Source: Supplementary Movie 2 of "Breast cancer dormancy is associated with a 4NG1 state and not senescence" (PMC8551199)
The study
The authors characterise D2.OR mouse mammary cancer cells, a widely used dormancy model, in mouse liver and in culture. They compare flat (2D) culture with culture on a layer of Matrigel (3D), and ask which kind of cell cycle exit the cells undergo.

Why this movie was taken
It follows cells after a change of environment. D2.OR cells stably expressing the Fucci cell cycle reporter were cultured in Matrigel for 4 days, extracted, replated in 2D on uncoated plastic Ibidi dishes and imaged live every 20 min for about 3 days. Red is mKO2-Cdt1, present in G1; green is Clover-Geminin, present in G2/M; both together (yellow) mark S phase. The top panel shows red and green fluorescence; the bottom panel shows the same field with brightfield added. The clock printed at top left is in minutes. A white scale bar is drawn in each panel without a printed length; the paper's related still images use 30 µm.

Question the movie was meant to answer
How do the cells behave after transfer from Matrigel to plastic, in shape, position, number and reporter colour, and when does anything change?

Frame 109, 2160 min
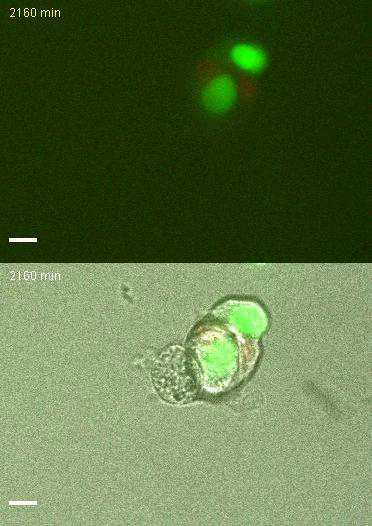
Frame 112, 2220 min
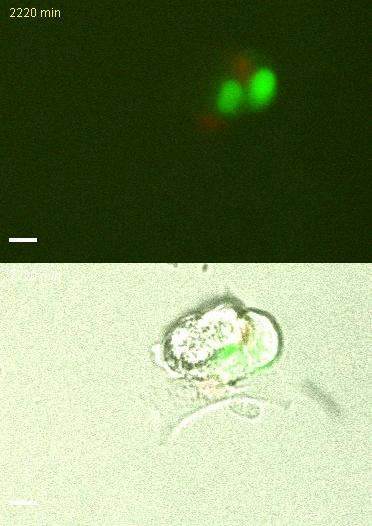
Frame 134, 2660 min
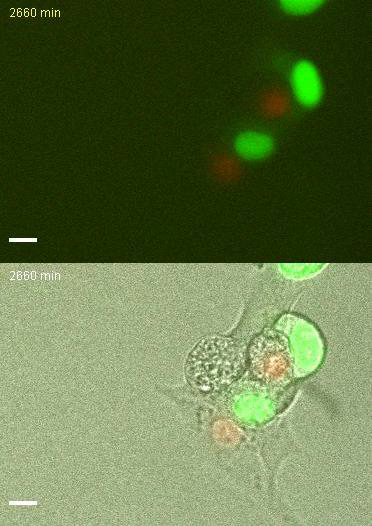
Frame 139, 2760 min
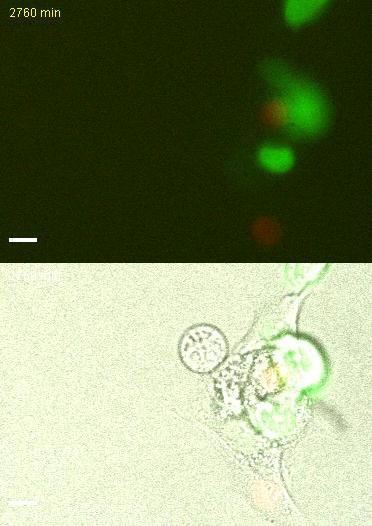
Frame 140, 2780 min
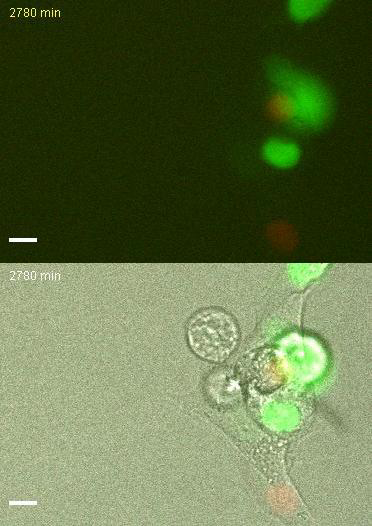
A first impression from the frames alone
Bright-Geminin cells stay undivided for a day or more. Seen: two bright Geminin nuclei stay in view from about 2060 to 3480 min without division, and one similar nucleus was present from about 840 min, although its identity through the rolling is uncertain. Known: Geminin persists while APC/C is inactive, and most mammalian S/G2 phases are much shorter. Inference: part of the population may re-enter the cycle and then stall in S or G2, perhaps with replication stress, DNA damage or polyploid DNA, so loss of Cdt1 alone would overstate awakening. Phototoxicity from repeated imaging is a serious alternative.

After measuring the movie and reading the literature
A re-awakened dormant cell stalls, then bursts
In a movie of dormant breast cancer cells "waking up", two bright green (Geminin-positive) cells do not divide in view for about a day, and one of them then breaks up into green bubbles that make up three of the five green objects in the paper's summary picture.

What cannot be tested comes first. There is no unimaged control, no DNA or damage marker, no normal S/G2 length for D2.OR and no second movie, so the cause of what follows is open.

Dormant D2.OR cells moved from Matrigel to plastic lose red Cdt1 and gain green Geminin, and the paper uses this movie to say dormancy reverses. The first reader noticed that two bright green cells do not divide. That holds for 2 of 2 cells. Both are in focus from 2060 min. The brighter leaves the field undivided at 3480 min, after 23.7 h, fate unknown. The other keeps its Geminin until 3600 min, 25.7 h, and has burst by the next frame. Its peak halves while regional green stays the same (1492 to 1560): spilled, not degraded. The area to its left goes from 27 to 1705 green pixels in one frame. One of the pair was probably green for 47-49 h, but the cluster signal dips at 2040-2100 min, so this is inference.

One dim cell in the same field divides normally: it rounds at 3060 min, loses its green within 40 min, splits, and its daughters turn faintly red four to five hours later. Division could be seen here. The brighter stalled cell also rounds and blurs at 2740-3240 min. No loss of total and a return to a bright nucleus favour defocus over an aborted mitosis, but the edge measurements are mixed.

Is it replication stress? The length looks abnormal beside unirradiated HeLa-Fucci (<15 h), and release from long drug arrest can cause replication stress. Against this, p53-null RPE1 reached mitosis, D2.OR lack p53, the clump was long unattached, and both stalled cells are bright reporters under repeated illumination. Light or reporter damage is at least as likely. Geminin-positive arrest followed by interphase death is known under Vpr.

The firmest new point concerns the paper's Fig. 4h. It is this field turned 90 degrees; five landmarks fit frame 195 within 1.4 movie pixels. Of its five green objects, three are bodies from the burst cell, shown over the S/G2/M key. All three can be followed by eye in every frame from the burst, although automatic linking broke at jumps and contacts. The other two green objects and both red nuclei are intact, and the replated population grows, so reversibility itself is not in doubt. Only a count of green discs in that panel would mislead.

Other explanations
1. Phototoxicity, handling damage or high reporter load. For: imaging every 20 min for 65 h; both undivided cells are bright while the one dividing cell is very dim; B2 dies late. Against: that neighbour divides and respreads. No unimaged control. ~45% of the stall.
2. Slow viable S/G2 from poor attachment. For: floating clump until ~2060 min; first divisions in Fig. 2h range from about 20 to almost 90 h after replating. Against: still undivided ~24 h after spreading began, and one dies. ~25%.
3. Identity swap or unseen division. Weak after 2060 min (no Geminin drop). Before that the cluster integral dips at 2040-2100 min, so about 15% for the early part.
4. Aborted mitosis of B1 at 2740-3240 min. For: the cell rounds and edge fall width goes 5-8 -> 12-19 px; at 3060-3240 min the signal no longer passes the apparent brightfield rim (15% point 26-35 against rim 31-38 px), and at 2900-3000 min it does (27 against 18; 39 against 31). Against: signal passes the rim at 2740-3000 min (defocus), no loss of integral, nucleus returns with full Geminin, and the real mitosis nearby loses Geminin within ~40 min. The dim nucleus D overlaps B1 in this window, so the integral is not clean. ~12%.
5. Endoreplication: needs Geminin cycling, none seen; <5%.
6. Display artefact: excluded for presence and fate, but intensities are not linear.

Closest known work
Nearest opened: PMC3899331 (passages): in HeLa/Fucci2 with Vpr, 16.3% of cells stayed arrested to the end of observation, and ~5.5% died in S/G2/M without mitotic rounding. Same sequence of Geminin-positive arrest then interphase death; different cause and cells.

PMC8922273 (opened, passages): RPE1-FUCCI released from long CDK4/6-inhibitor G1 arrest show replication stress and first-cycle defects. Same design; but p53-null cells entered mitosis, unlike B2.

PMC12974427 (opened, passages): MCF-7 released from palbociclib, 85% divide within 30 h.

PMC4202296 (opened, passages): HeLa-Fucci green phase <15 h unirradiated, longer after irradiation.

PMC8551199 (source, opened): re-entry and time to first division only.

PMC3344859 (abstract opening only, not opened): Fucci and death after Cdc7 depletion.

What is left as new: one example of stall and burst after Matrigel dormancy, with cause unknown, and the identity of 3 of 5 green objects in Fig. 4h.

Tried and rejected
Division at 2040-2060 min making two green nuclei: disfavoured because the halo was already present; the integral dips but does not collapse to background.
Mitotic slippage of B1: disfavoured, mixed edge data.
Automatic tracking of the dim dividing nucleus failed; scored by eye at raised gain.
Automatic separation of B1 and B2 failed at 2240-2320 min.
Automatic backward linking of the three bodies broke for all three; subtracting the position of nucleus D gave three bodies in 182-184, 188-192 but 4 or more candidates in 185-187 and 193-195, from other green signal and double peaks. Continuity therefore rests on viewing every frame.
Top-edge cell not used: partly outside the field.
Searches for a D2.OR S/G2 length or a post-dormancy G2 stall found none (titles and abstracts only).

